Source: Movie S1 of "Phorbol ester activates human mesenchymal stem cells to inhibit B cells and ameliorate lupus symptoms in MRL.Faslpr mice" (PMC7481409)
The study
The authors culture bone marrow-derived mesenchymal stem cells (MSCs) from mouse or human with purified B cells, and test whether and how MSCs affect B cells, with lupus as the disease context.

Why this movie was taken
It tests the role of an MSC chemokine at the single-cell level. MSCs come from C3H/HeN mouse bone marrow; B cells come from the spleens of lupus-prone MRL.Fas lpr mice. They were seeded in the two chambers of a culture insert, which was then removed: MSCs on the left, B cells on the right of each panel. Panel A: MSCs transfected with negative control siRNA. Panel B: MSCs transfected with siRNA against the chemokine CXCL12. Greyscale transmitted-light images (apparently phase contrast), 10x objective, no fluorescent marker. Images were taken every 2 min for 12 h; no clock is printed, and whether the file covers the full 12 h is unsure. Yellow scale bars, length not given.

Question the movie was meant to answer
How do B cells move relative to the MSCs, and does CXCL12 knockdown in the MSCs make any difference?

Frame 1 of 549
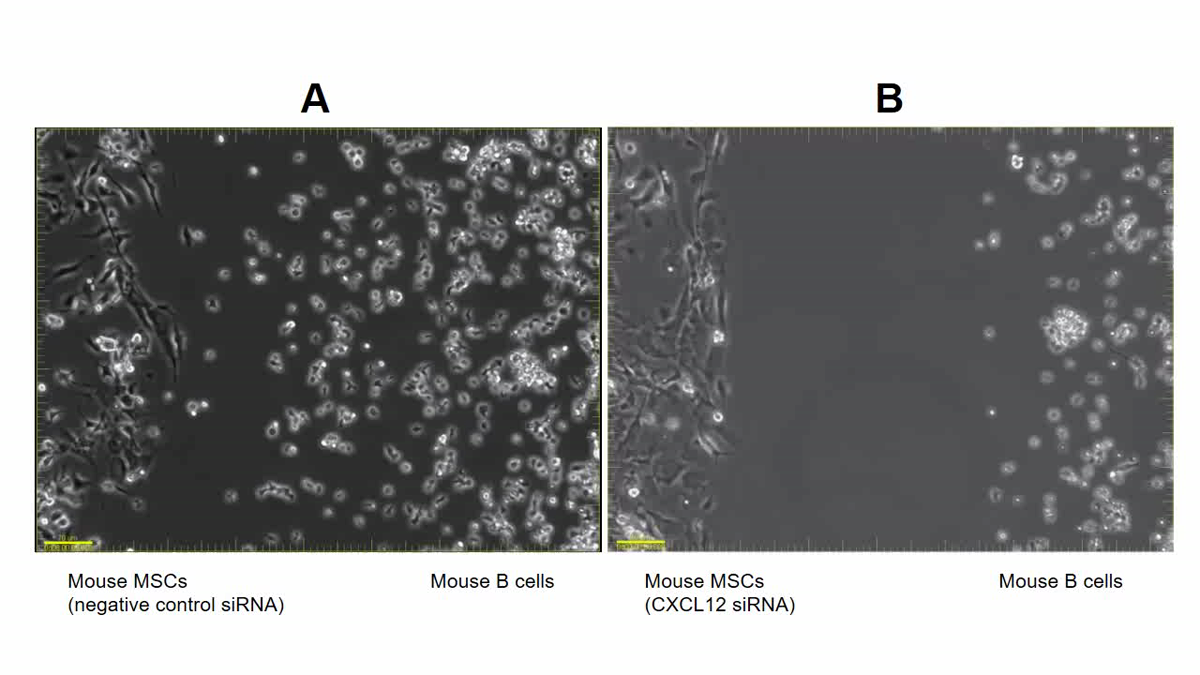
Two cell populations face each other across a strip of bare dish: adherent marrow stromal cells (MSCs) and loosely attached splenic B cells from lupus-prone mice. In bone marrow, stromal cells secrete CXCL12, and B-lineage cells sense it through the Gi-coupled receptor CXCR4, which polarises actin, drives crawling and strengthens integrin adhesion, holding them near the stroma. The experiment asks whether MSCs attract B cells this way: if so, silencing CXCL12 should weaken any bias of B-cell movement toward the MSCs. The knockdown itself cannot be seen here.

The MSCs in both panels are spread and spindle-shaped, forming a ragged front with some rounded, refractile cells on or among them. The B cells are small and round, lying singly, in short chains and in compact clumps; B cells often aggregate in culture, and some clumps may contain dying cells. A few elongated outlines could be motile cells or touching pairs, which one frame cannot resolve.

The two cultures are not shown at the same moment. The control image is out of sequence: it comes from the end of the run, near 6 h, and is shown before the recording proper begins. Its dense B cells, some already close to the stroma, are therefore not a starting state. The CXCL12-silenced culture is shown early, with a wide and almost empty gap, so the two panels cannot be compared here.

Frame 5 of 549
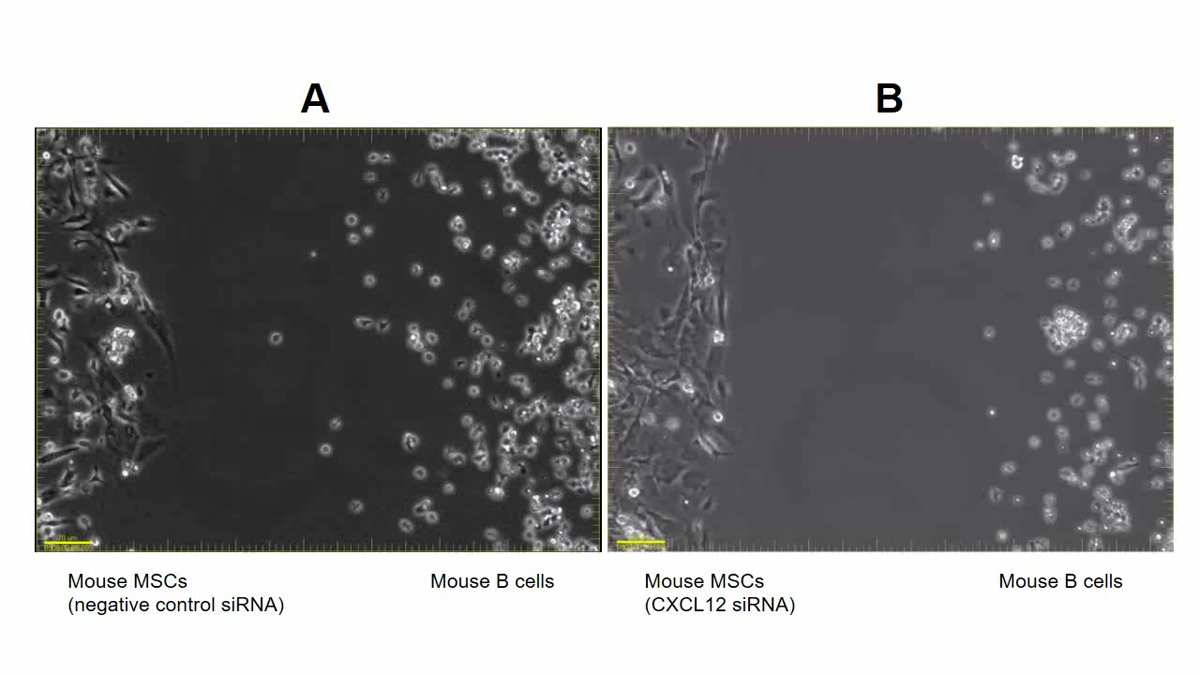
The recording now really begins, and both cultures start with a wide, nearly empty gap. The B cells have not retreated from the control MSCs: nearly every B cell, and the MSCs' own shapes and front, change in a single step because the late image gives way to an early one, stamped 2 min. In other work, lymphocytes crawl at several micrometres per minute and MSCs far more slowly, so neither could rearrange like this between neighbouring images.

This is a fairer baseline, but not an equal one. More B cells lie in the control field, roughly 110 against 70, and the leading edge of their population starts about 0.3 mm from the MSC front, compared with about 0.4 mm beside the CXCL12-silenced MSCs. Control B cells therefore have more neighbours and less distance to cross before any chemokine acts. Two control B cells already sit alone low in the gap and another in mid-gap, probably from seeding. Beside the silenced MSCs the same image is still on show, so nothing has moved yet. No CXCL12-dependent attraction can be judged.

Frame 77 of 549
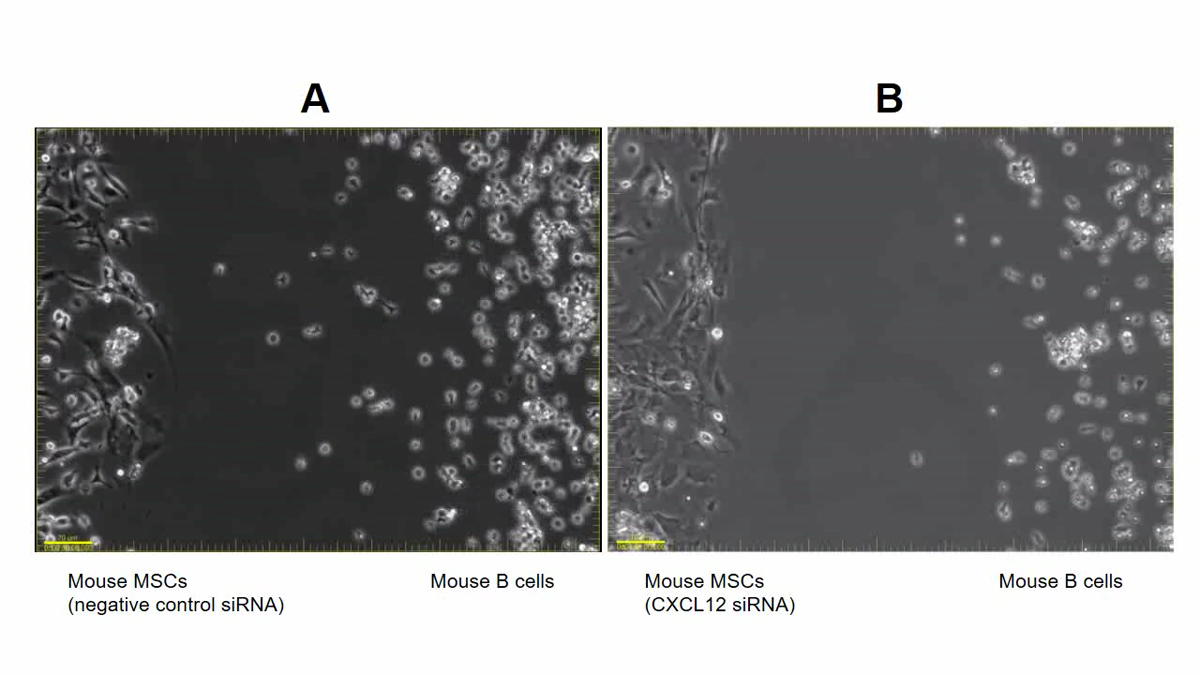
B cells are crawling in both cultures, and a few have moved ahead into the bare gap, though the main population has not advanced. Beside control MSCs, several scouts now lie beyond the earlier edge. One appears to have gone steadily toward the stroma before veering along the gap, while two nearby cells never moved, which argues against fluid flow carrying the whole population. Some B cells are elongated, as expected of polarised, actin-driven crawling, and their clumps regroup, probably through transient adhesion.

Beside CXCL12-silenced MSCs, fewer B cells venture out, but one has moved well into the gap and the large clump persists. Entry is therefore not abolished by the knockdown, whose efficiency is not shown. The control field also holds more B cells, so random dispersal into empty space could produce the difference. CXCL12 attraction is plausible but unproven. Both MSC fronts hold position with only modest shape changes, so any narrowing of the gap so far comes from B cells.

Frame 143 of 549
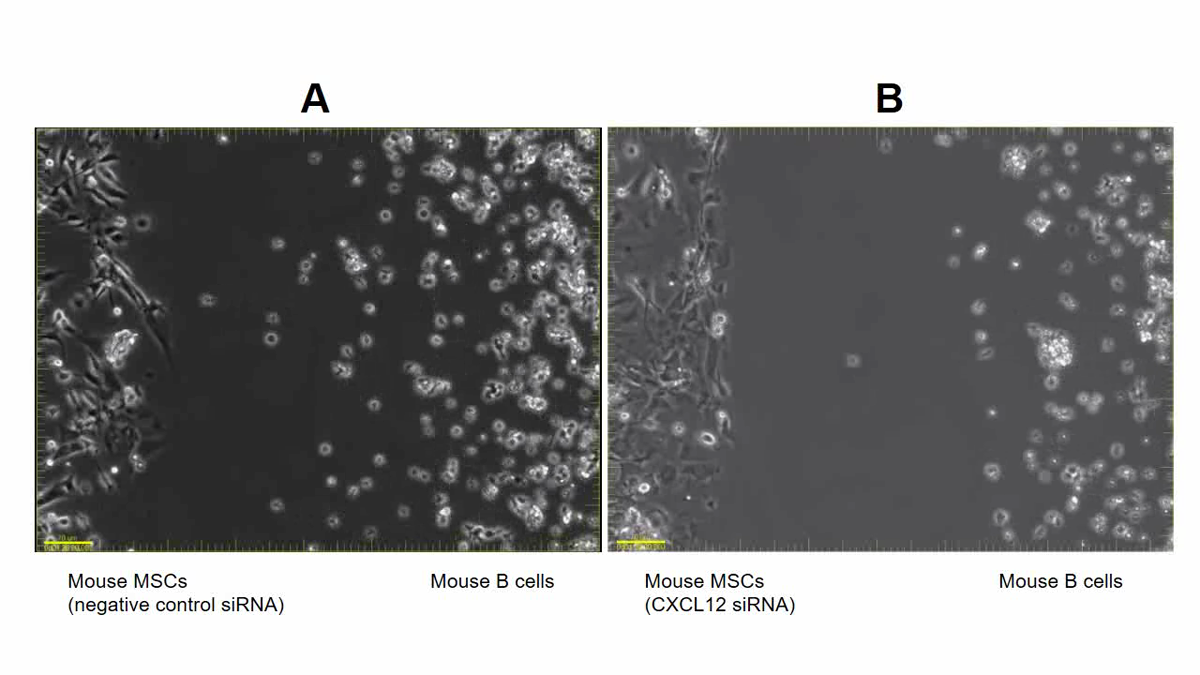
The control B cells are now loosening into the gap as individuals and small groups, not advancing as a sheet. The foremost scout does not join the stroma: it crawls along the control MSC front, drawing somewhat nearer but still roughly 80 µm short, and leaves through the field edge. A path that turns along the front suggests no strong pull at that distance. A second B cell followed into the space it left and closed on the stroma, while at least two others stayed almost fixed, so motility still differs greatly from cell to cell. Small groups assemble, stretch into chains and break up, consistent with transient adhesion between crawling lymphocytes.

Beside CXCL12-silenced MSCs, the lead B cell also moved obliquely toward the stroma, mostly early on, then slowed. A second entered the gap, but most stay near their starting edge and the large clump persists. Directed approach therefore survives in at least one cell, perhaps through residual CXCL12, other cues or chance. The control's greater spread fits CXCL12–CXCR4 attraction but also its denser B-cell population dispersing into empty space.

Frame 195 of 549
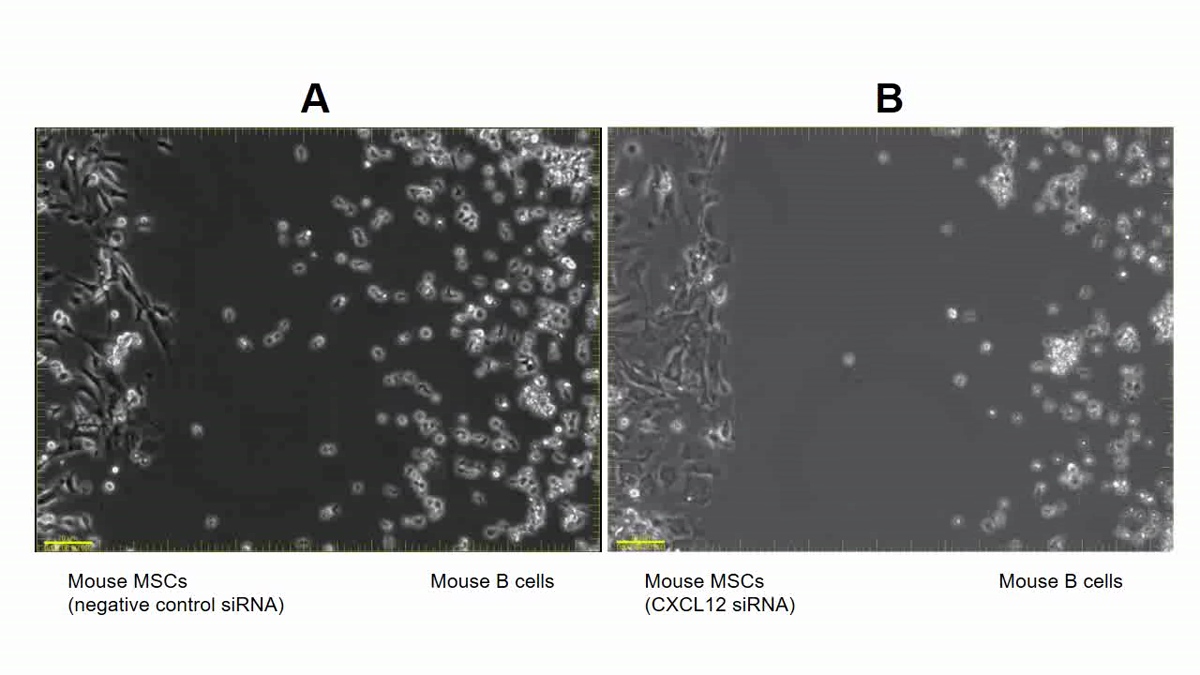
Control B cells keep spreading into the gap, though mostly along wandering paths. One low in the gap is the exception: it crawls at about 4 µm/min on an oblique path that brings it steadily nearer the MSC front, to within roughly 60 µm. The cell that was furthest ahead near mid-gap makes little net progress, while neighbours catch up and meet as pairs or short chains. One of the long-static cells appears to stay put as others regroup around it. Stop-and-turn movement in most cells, with one sustained approach, fits random motility or a shallow chemokine gradient better than strong, uniform CXCL12 guidance. The rounded cells at the upper stromal front are not new B-cell arrivals; they formed earlier where a spread MSC process drew in.

Beside CXCL12-silenced MSCs, the lead B cell has practically stalled in mid-gap, and few follow. Most B cells stay near their edge, gathering into larger clumps, so adhesion between them may be holding some back. The contrast favours the control, but its higher B-cell density still confounds it. Both MSC fronts stay in place, although one isolated spindle-shaped cell, probably an MSC, has entered ahead of the control front from the field edge.

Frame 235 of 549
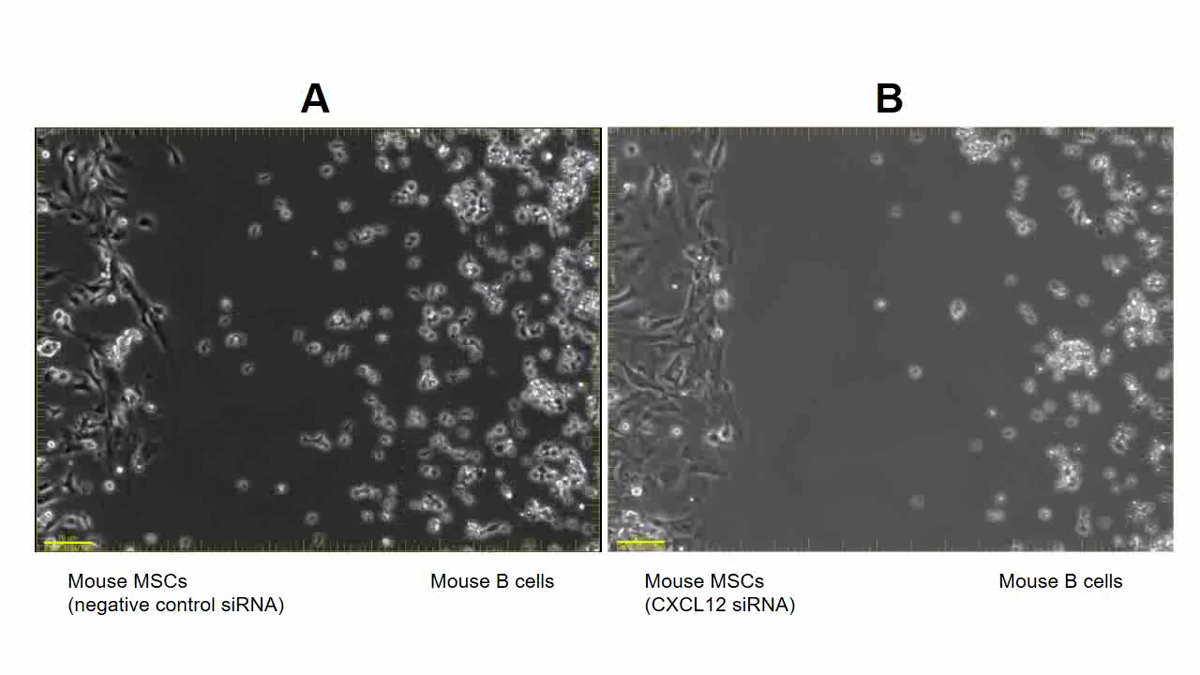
A control B cell now reaches the MSCs. The low runner covers its last 60 µm or so, arrives at the lower stromal front about halfway through the interval and then stays against it, which fits attraction followed by adhesion, though phase contrast cannot show binding. Other leaders hover just short of the front. Behind them the control population moves forward loosely: the dense edge has shed many singles, pairs and short chains into the gap, so cells fill space that was nearly bare. A new compact clump has formed among the control B cells too, so clumping alone cannot explain the weaker spread beside silenced MSCs. The rounded MSCs at the upper stromal front remain in place.

Beside CXCL12-silenced MSCs, the lead B cell was not finally stalled: it crawled along the gap, then drifted back slightly from the stroma. A second advanced toward it, others barely moved, and the upper clump shifted along the gap as a unit. These mixed directions fit weakly guided or random motility. The contrast now fits CXCL12 attraction better, but crowding could still push control cells outward.

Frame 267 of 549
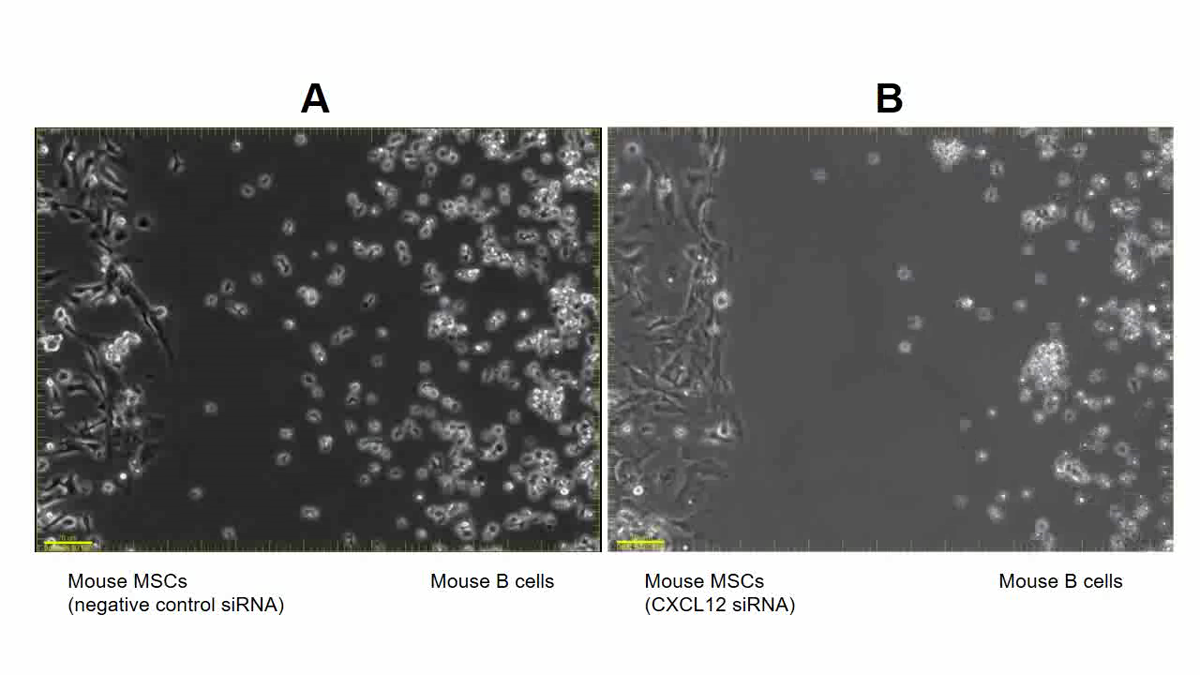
Control B cells keep dispersing into the gap, partly because their clumps come apart. The upper compact clump loosens, stretches into chains and breaks into singles and small groups, so its cells were alive, motile and reversibly attached. Another clump nearer the edge stays intact. The B cell that reached the lower stromal front remains there and grows dim against the MSCs, probably flattening onto or slipping beneath them. Most other leaders gain little and hover short of the front, though one low in the gap moves clearly closer, so the stroma's reach over these cells still looks weak or patchy.

Beside CXCL12-silenced MSCs, an upper B cell advances steadily and becomes the foremost, while the former leader seems to drop back and another holds its place. The large clump also grows taller and shifts stromaward, mainly late in the interval, and the upper clump moves the same way. Movement toward silenced MSCs therefore persists, perhaps through residual CXCL12, another cue or outward spreading. Fewer single cells are released there, so stronger clump cohesion could contribute to the difference, alongside lower density or weaker attraction.

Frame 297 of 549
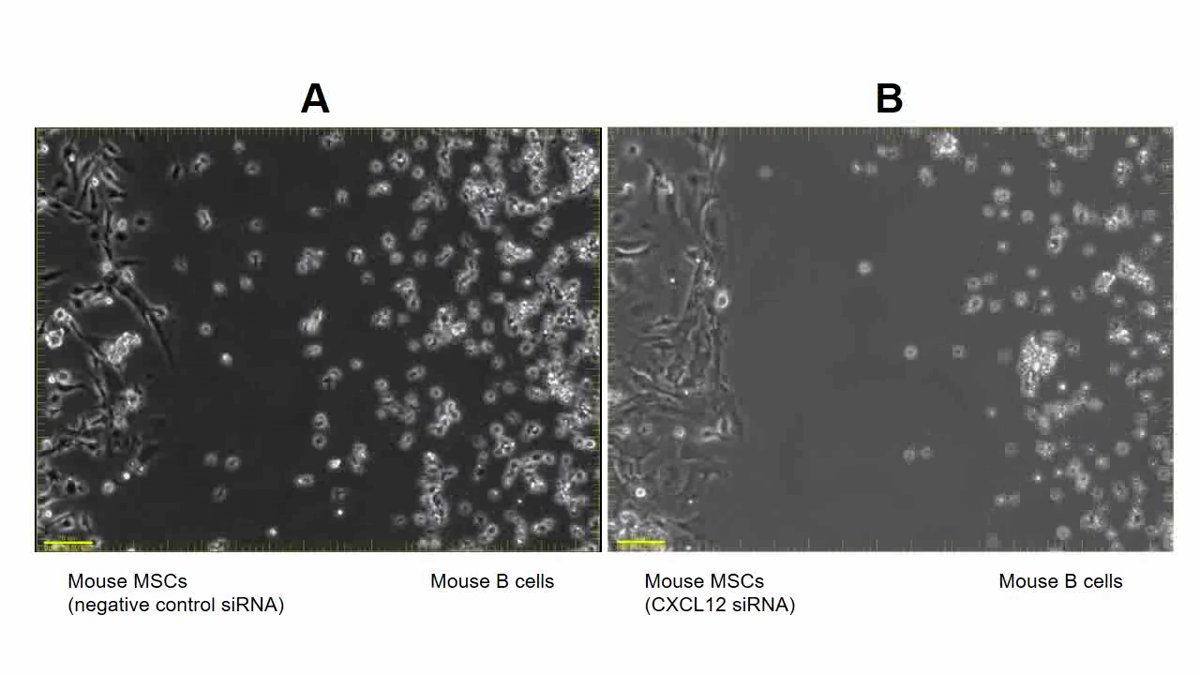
B cells beside CXCL12-silenced MSCs are now also leaving their clumps, so many more singles lie along their edge. The smaller lower clump has largely come apart. The large one rounds up, then stretches again but persists. This weakens my suggestion that stronger clump cohesion holds these cells back. The foremost cell keeps advancing until it lies only a short distance from the silenced stroma, a second also gains ground, and a pair has appeared low in the gap. Approach clearly does not require normal CXCL12 levels, assuming the knockdown worked; residual chemokine, other cues or random crawling could suffice.

Control B cells continue to spread, and more leaders now form a sparse line near their MSCs without an obvious final dash. The clump that had stayed intact near the edge has loosened, while another packs together higher up, so adhesion remains reversible. The control still sends out more cells, but also has more to send. Both MSC fronts stay put.

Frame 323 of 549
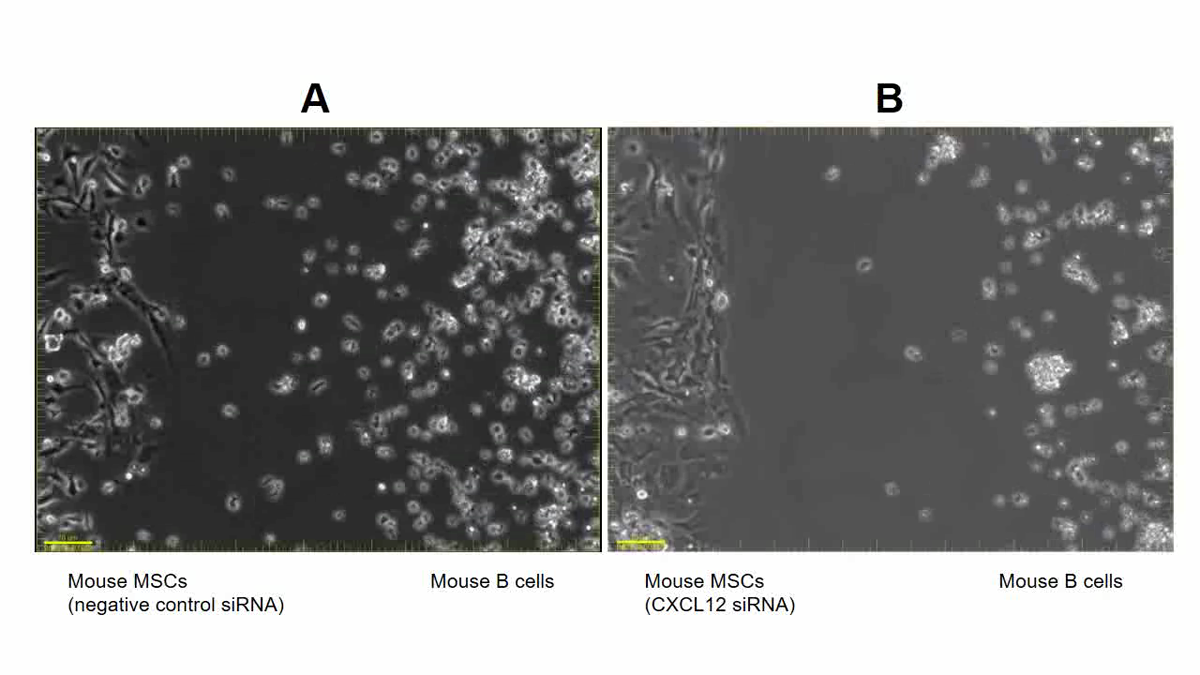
Several control B cells now reach the MSCs. A pair and some singles crawl from the gap to the upper front and settle close to it, one meets the long stromal process bordering the gap, and a round cell of B-cell size appears against the lower front, close to where the earlier arrival faded from view. CXCL12-triggered integrin adhesion could hold B cells there, but phase contrast cannot show binding. The upper mid-gap has meanwhile thinned and the dense edge has not advanced as a whole. Behind it, B cells pack into new clumps while others loosen, so reversible adhesion continues.

Beside CXCL12-silenced MSCs, the foremost B cell does not make contact: while still close to the stroma it turns along the front and leaves through the field edge. A follower, after pairing briefly with its neighbour, gains about 30 µm and takes its place, still well short of the MSCs. Two mid-gap cells barely move, and the low pair separates, with one cell edging stromaward. The large clump becomes compact and round, and several edge singles regroup. Arrivals beside control MSCs, with a near miss beside silenced ones, fit CXCL12 attraction, but few cells are involved and control density remains higher.

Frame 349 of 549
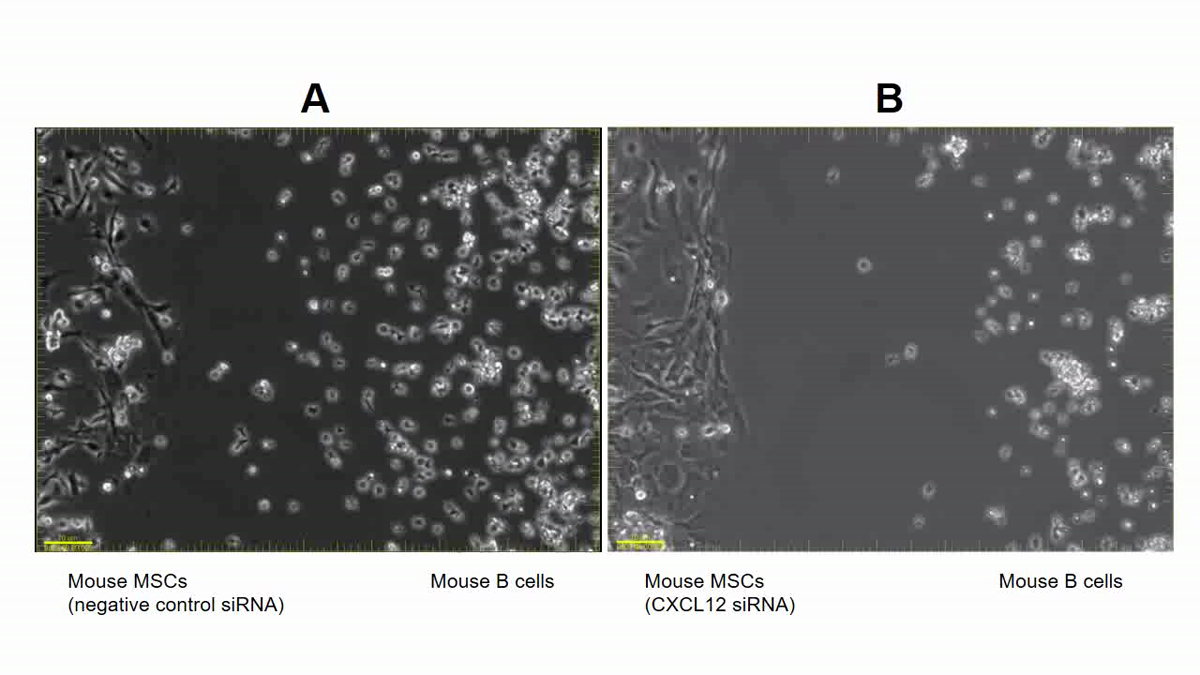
Control B cells are dispersing from their dense edge, mainly because packed groups there stretch into chains and release singles and small groups. The space just ahead of the edge fills while a new clump forms within the population, so adhesion remains reversible. Leaders gain little overall: two low in the gap seem to edge stromaward, and a neighbouring pair advances no further. The cells that had reached the stroma mostly stay: one crawls along the long stromal process, one holds at the lower front, and a small group including a pair stays close to the upper front. This supports retention there, whether through CXCL12-strengthened adhesion or another contact signal.

Beside CXCL12-silenced MSCs, the two upper mid-gap B cells barely move. A follower probably catches up with the third to form a pair, while one low cell drifts back from the stroma. The large clump loosens and elongates without advancing. This looks like weakly directed motility. The control's greater spread still fits CXCL12 attraction, but much of it now comes from a crowded edge dispersing.

